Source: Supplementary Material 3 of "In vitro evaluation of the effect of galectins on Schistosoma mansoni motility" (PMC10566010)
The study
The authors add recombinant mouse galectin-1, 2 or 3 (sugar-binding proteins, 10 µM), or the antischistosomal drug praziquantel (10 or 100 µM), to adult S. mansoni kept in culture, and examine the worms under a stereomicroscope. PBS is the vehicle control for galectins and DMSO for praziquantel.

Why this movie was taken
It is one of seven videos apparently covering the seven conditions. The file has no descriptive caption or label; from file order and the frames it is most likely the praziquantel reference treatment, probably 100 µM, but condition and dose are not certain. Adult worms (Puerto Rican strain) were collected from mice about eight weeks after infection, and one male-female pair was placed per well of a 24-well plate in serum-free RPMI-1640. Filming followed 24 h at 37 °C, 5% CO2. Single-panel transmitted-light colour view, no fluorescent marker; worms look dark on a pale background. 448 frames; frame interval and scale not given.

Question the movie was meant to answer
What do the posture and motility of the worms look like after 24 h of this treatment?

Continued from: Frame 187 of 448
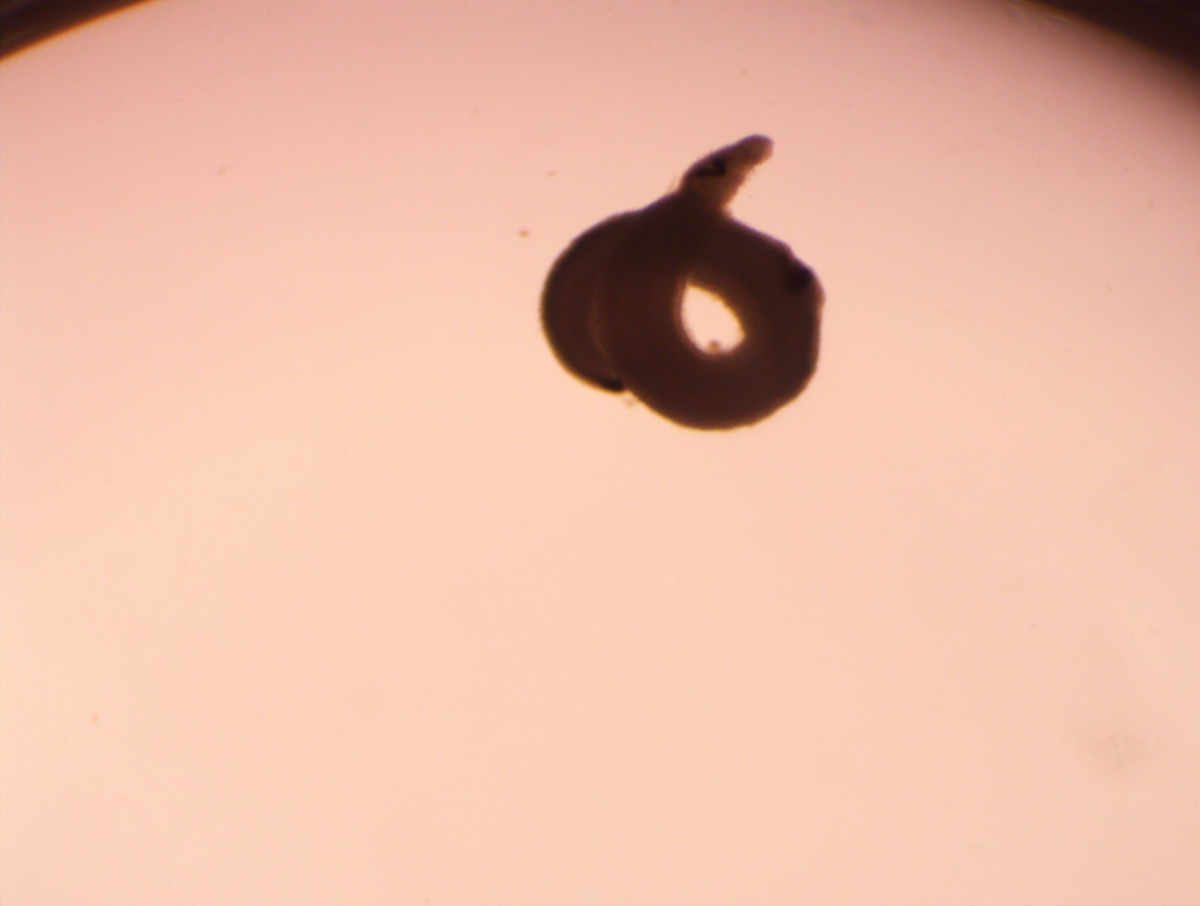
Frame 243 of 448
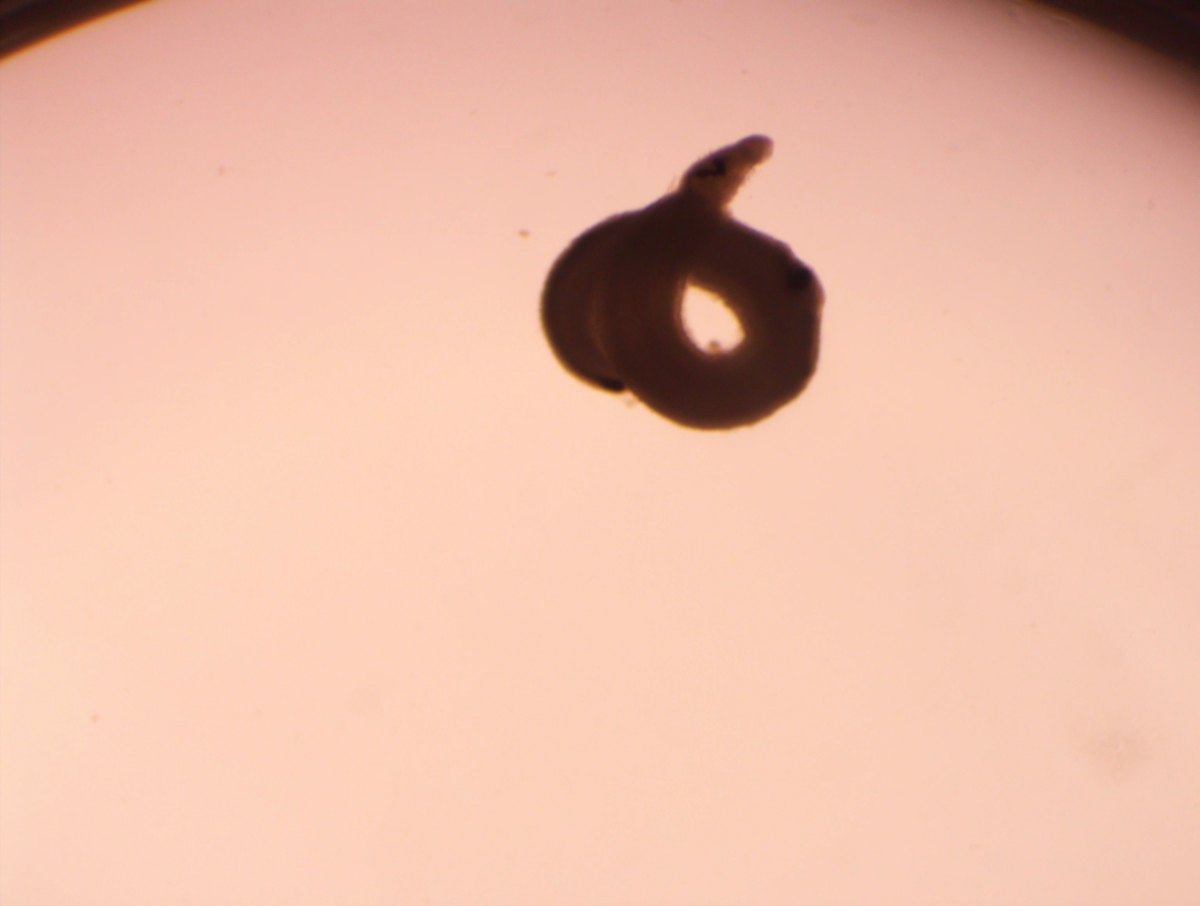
The worm stays still in its coil for another 56 frames, past the halfway point of the movie. The free end neither bends nor retracts in any frame, the ring's gap keeps its size and shape, and the bump on the ring's outer side stays as it was. No twitch starts and relaxes in between, and the probable haemozoin varies only at the level of flicker, so neither body-wall nor gut muscle shows resolvable work.

The coil has also not slackened. Something is therefore keeping it closed, or nothing is acting to open it: muscle still held short by calcium, if this is praziquantel, or tissue that stiffened after death in that posture. Stillness fits both. For the movie's question, the worm so far shows a tightly coiled posture with no detectable motility, though movements too small to resolve could be missed.

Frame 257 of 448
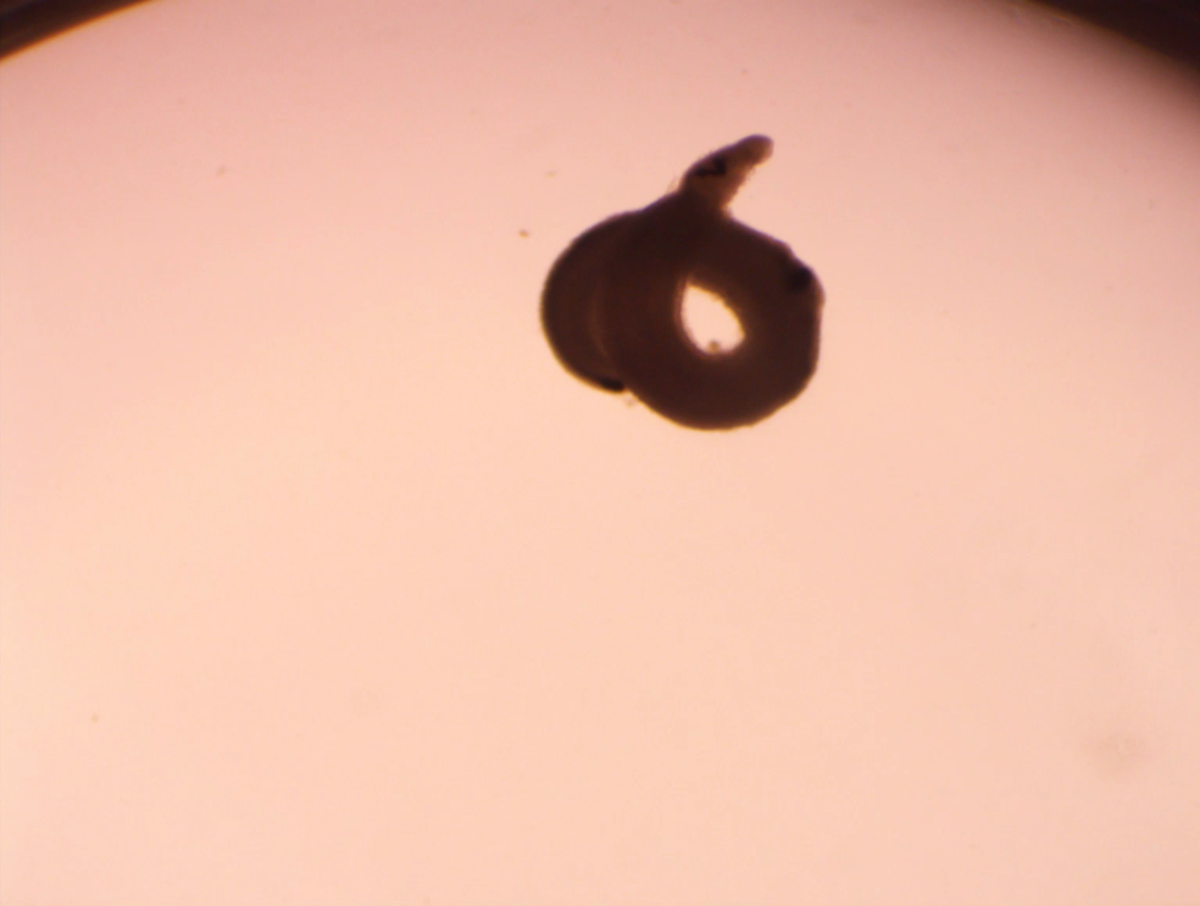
The worm stays fixed in its coil over these 14 frames, with no twitch in any one of them. The free end keeps its angle and length, the ring's gap and the bump on its outer side hold their outlines, and the probable haemozoin sharpens and blurs without moving along the gut. Neither body-wall nor gut muscle therefore does resolvable work.

This does not change the choice between muscle still held short by calcium, if this is praziquantel, and a worm that died contracted. The partner also remains unaccounted for: no second body moves separately, so if the overlapping arc is the other worm, it is as still as the first. A female enclosed in the male's canal would not be seen here at all, because the coiled tissue is too opaque.

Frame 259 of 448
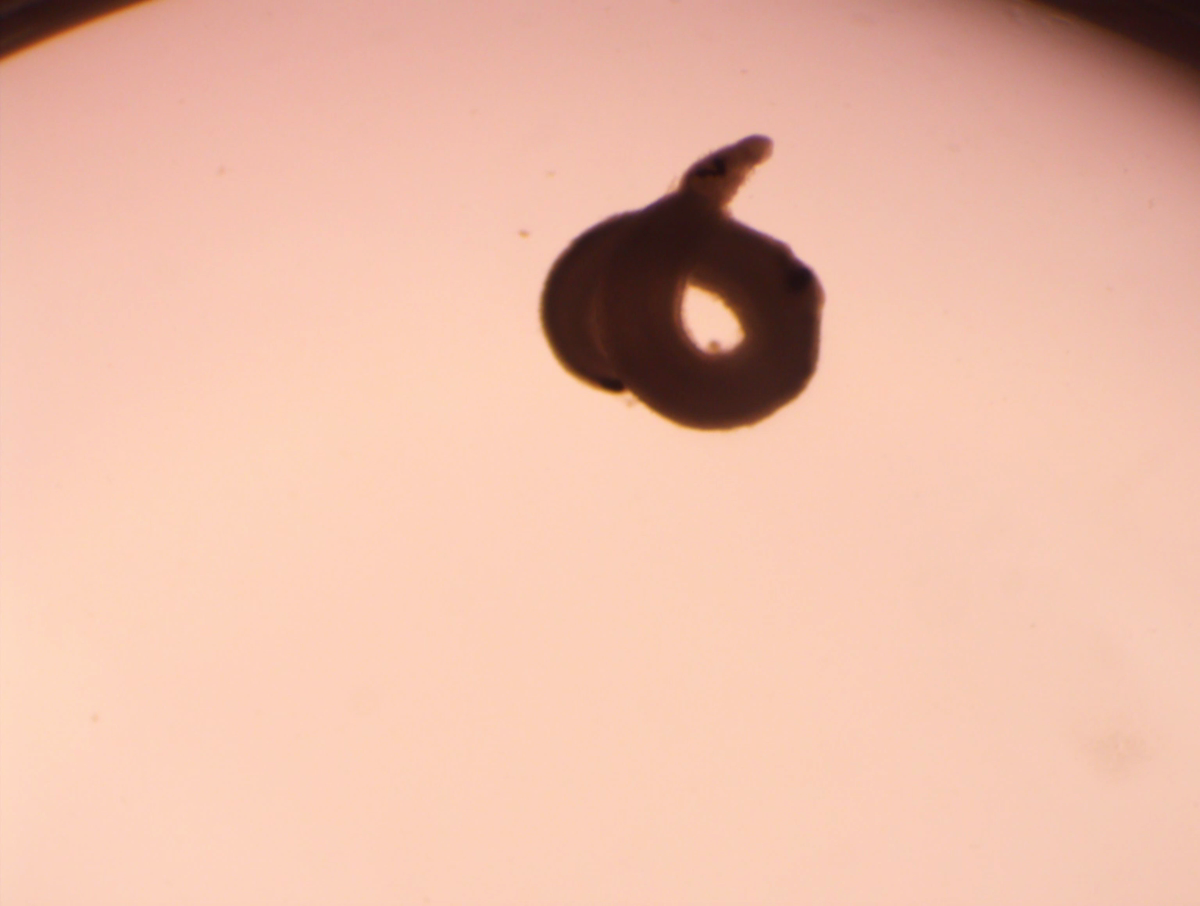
The worm stays motionless in its coil over these two frames: the free end keeps its angle and length, the ring's gap and the bump on its outer side hold their outlines, and the probable haemozoin does not move along the gut. Neither body-wall nor gut muscle does resolvable work. Two frames are too few to judge whether specks in the medium are being stirred by suckers or tegument movements too small to see.

So short a step excludes only an abrupt jerk. It leaves the choice where it was, between muscle still held short by calcium, if this is praziquantel, and a worm that died contracted.

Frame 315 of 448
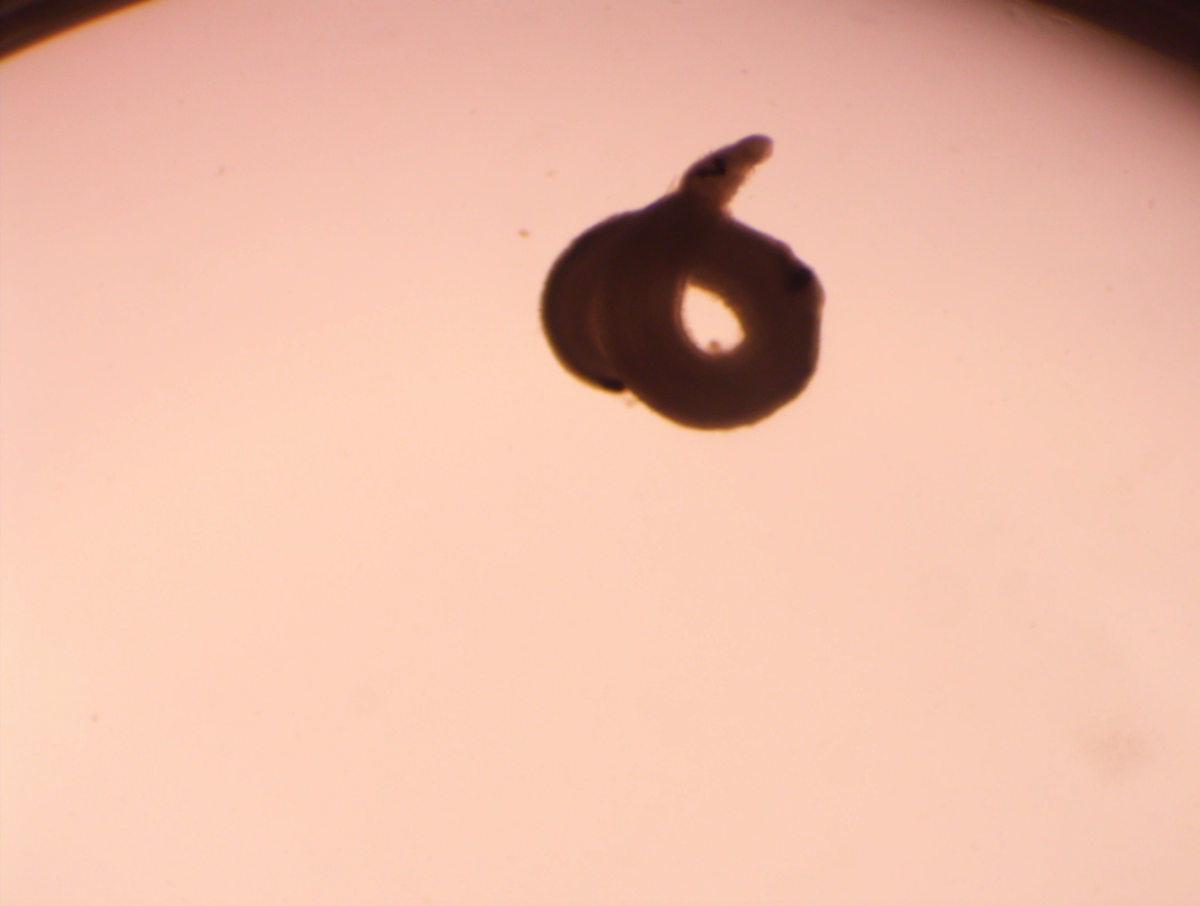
The worm stays still in its coil for another 56 frames, to about 70% of the movie. The free end keeps its angle and length, the ring's gap neither opens nor closes, and the probable haemozoin does not travel along the gut, so neither body-wall nor gut muscle does resolvable work.

The medium itself is not quite still. Fine free specks away from the worm creep slowly, in different directions on its two sides, by roughly a hundredth of the body's width in this stretch, while particles in the gap and beside the coil stay with the tissue and are probably stuck to it or to the plastic. The specks show no jerk or pulse that would betray beating suckers or body wall, so a weak passive current is the likelier cause. The body's own immobility remains the stronger evidence. It still fits muscle held short by calcium, if this is praziquantel, or death in a contracted posture.

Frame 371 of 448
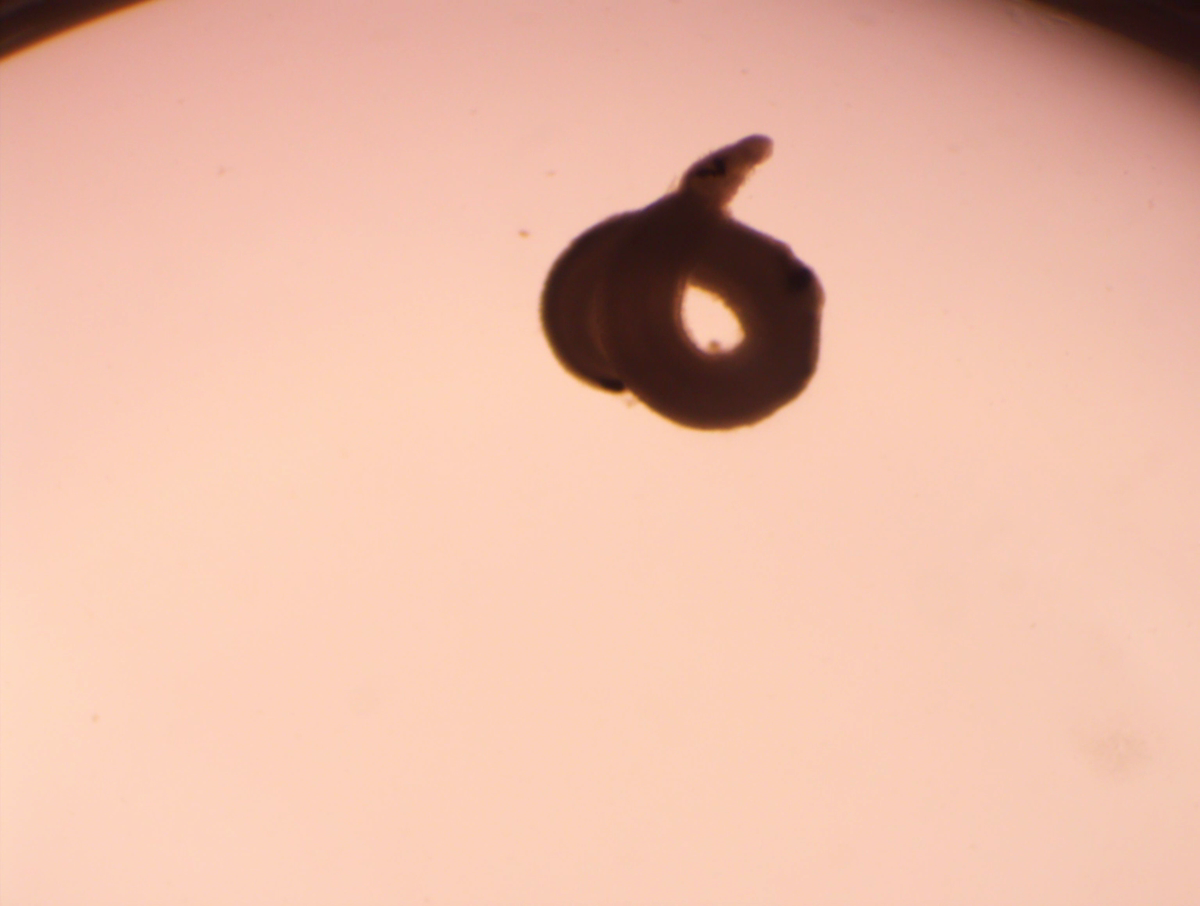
The worm does not visibly move for another 56 frames, to just past four-fifths of the movie. The free end keeps its angle and length and the ring's gap keeps its shape. The probable haemozoin does not travel along the gut, so there is no sign of gut contraction. Nor does pigment spill from the free end; that would exclude visible regurgitation only if this end is the head, because the schistosome gut ends blindly towards the tail. The bump on the ring's outer side does not swell, and no new bleb appears along the body margin. Any tegument damage was therefore either done before filming or is too slow or fine to see here.

The frames show only a coil that stays still, not an active contraction. If this is praziquantel, muscle held short by calcium remains a good explanation, but death in the same posture also fits.

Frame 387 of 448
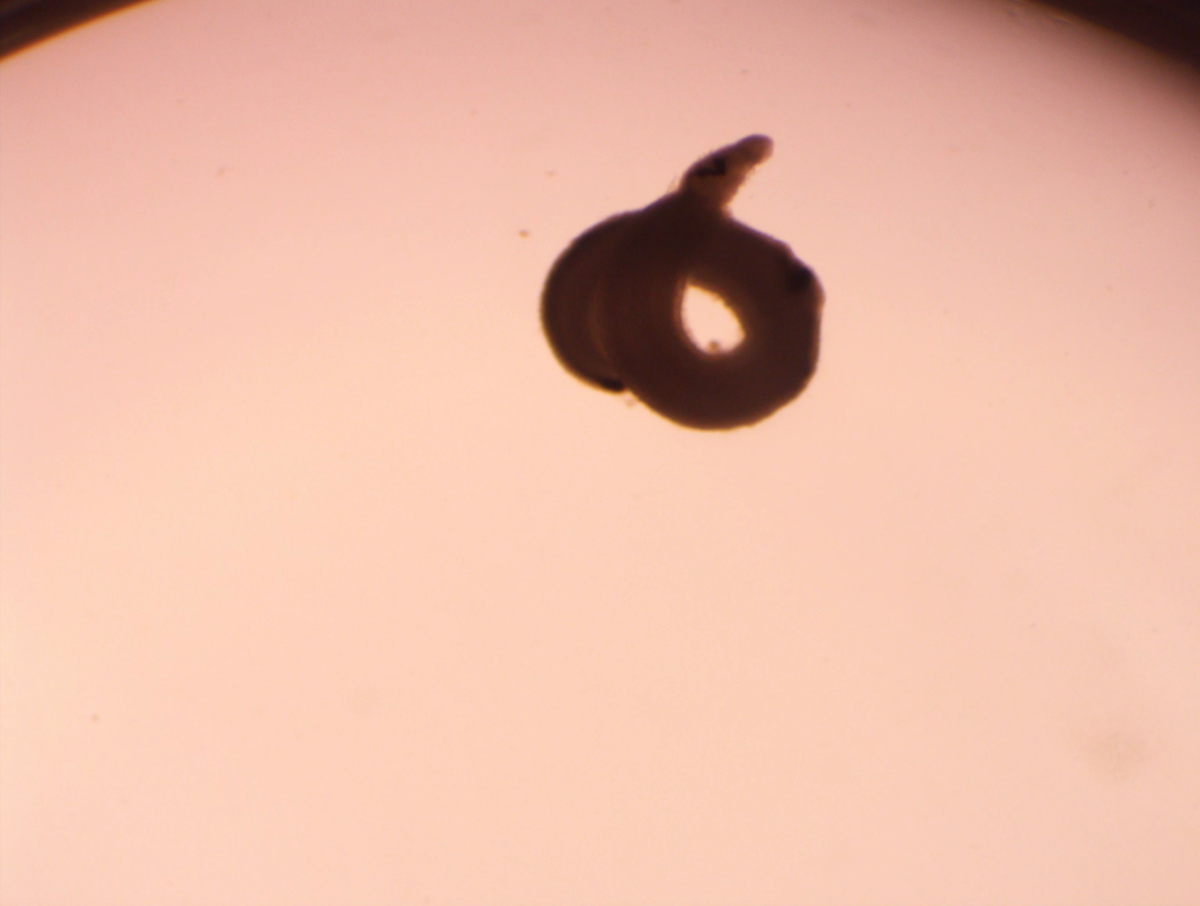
The worm stays still in its coil over these 16 frames, with no twitch in any of them. The free end neither bends nor shortens, the ring's gap keeps its shape, and the bump on its outer side holds its outline, so the body-wall muscle does no resolvable work. The probable haemozoin in the free end keeps its place, again giving no sign of gut contraction.

The absence of even brief movements makes a resting worm a little less likely. It says nothing new about cause: muscle held short by calcium, if this is praziquantel, and death in a contracted posture both predict this stillness.

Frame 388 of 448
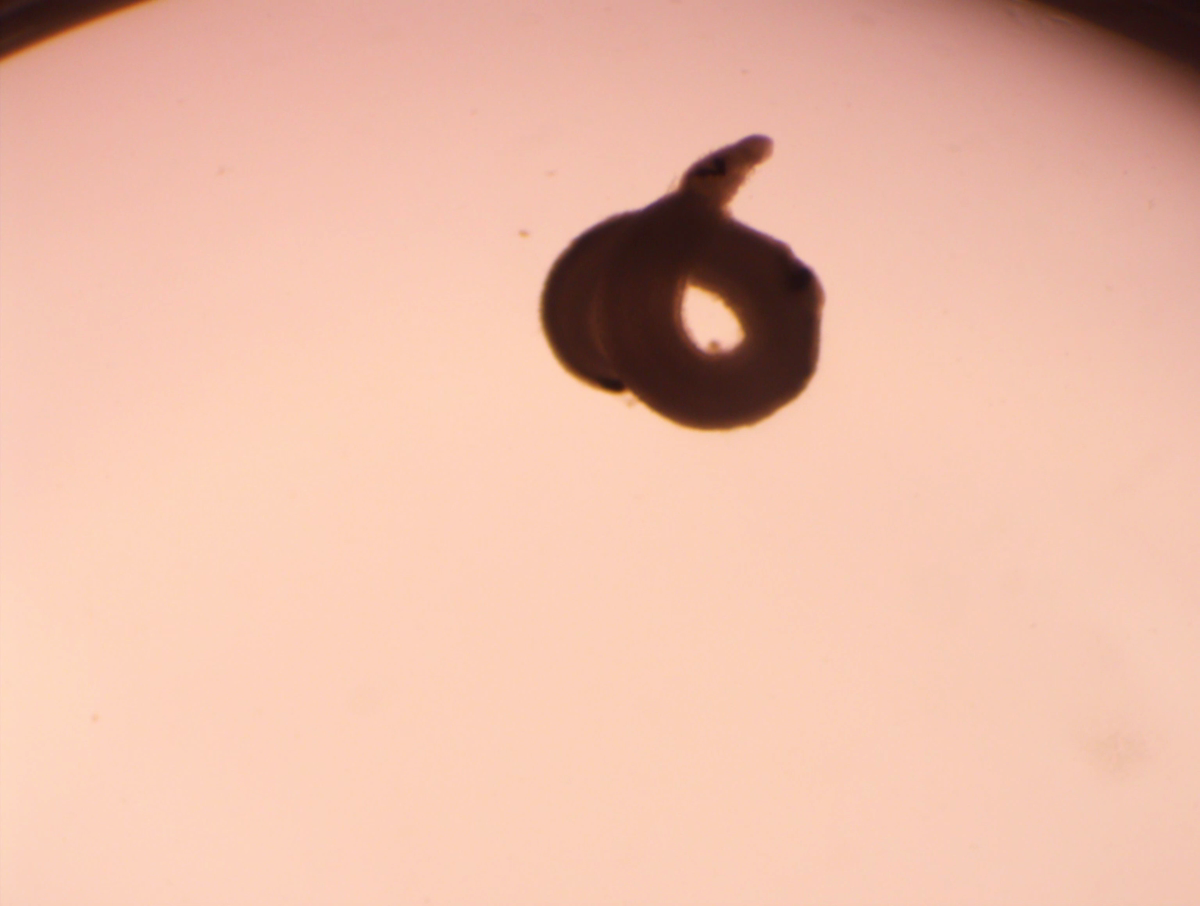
The worm stays still in its coil over this single-frame step: the free end keeps its angle and length, the ring's gap keeps its shape, and the bump with its dark spot on the ring's outer side holds its outline, so the body-wall muscle makes no resolvable movement. The probable haemozoin in the free end looks slightly broken up compared with the frame before, but its margin has flickered this way throughout, and it does not shift along the gut, so I do not read it as gut contraction.

One frame can exclude only an abrupt jerk. The reading therefore stands: a tightly coiled worm with no detectable motility, which could reflect muscle held short by calcium, if this is praziquantel, or death in a contracted posture.

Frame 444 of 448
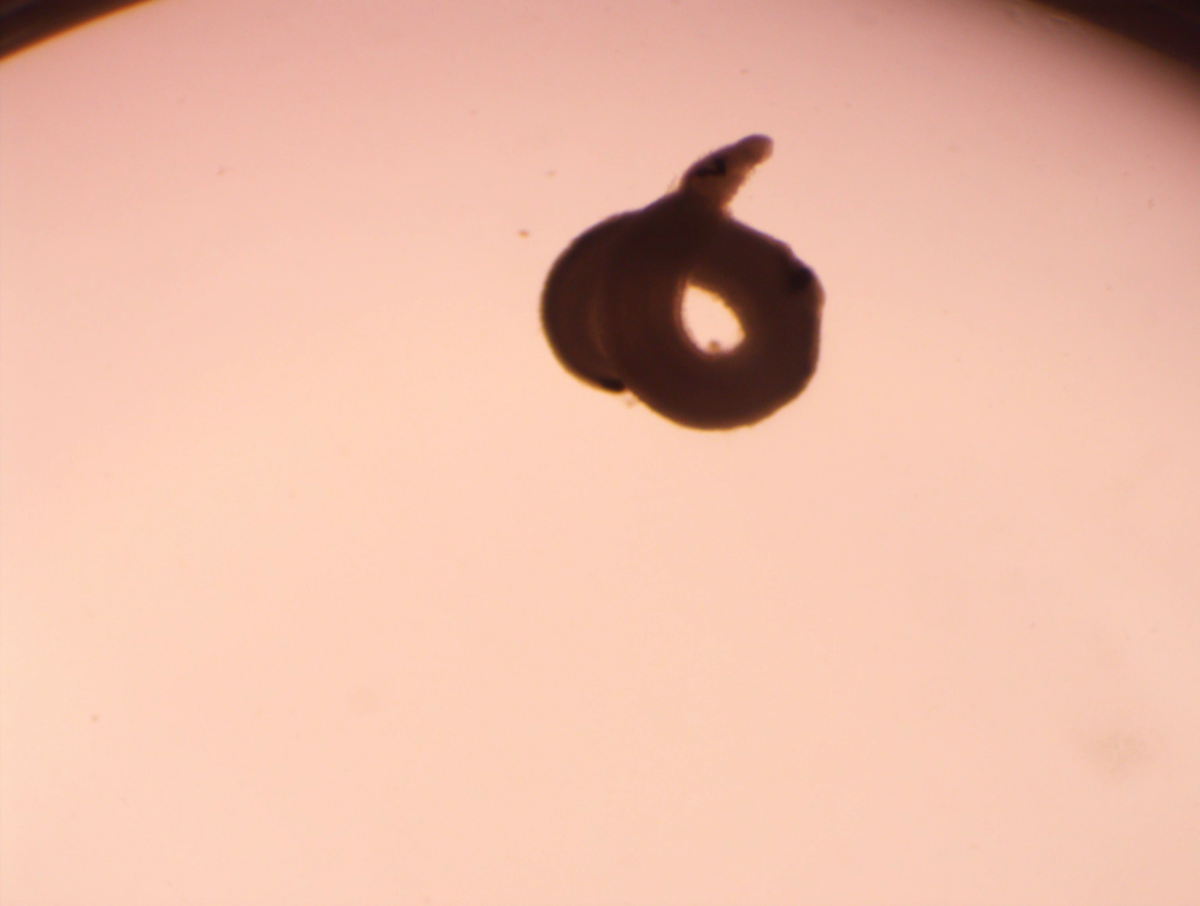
The worm stays still in its coil for another 56 frames, to within four frames of the movie's end. The free end keeps its angle and length, the ring's gap keeps its shape, and the probable haemozoin does not move along the gut, so neither body-wall nor gut muscle does resolvable work.

For the movie's question, the posture after 24 h is a tight coil with no detectable motility, and the partner, if it forms the overlapping arc, is just as still. Sustained calcium-driven contracture would explain this if the drug is praziquantel. Death in this posture also fits, and these frames give no way to weigh the two. A response to touch or a viability stain could. The condition was also inferred partly from these frames, so the stillness cannot independently confirm praziquantel.

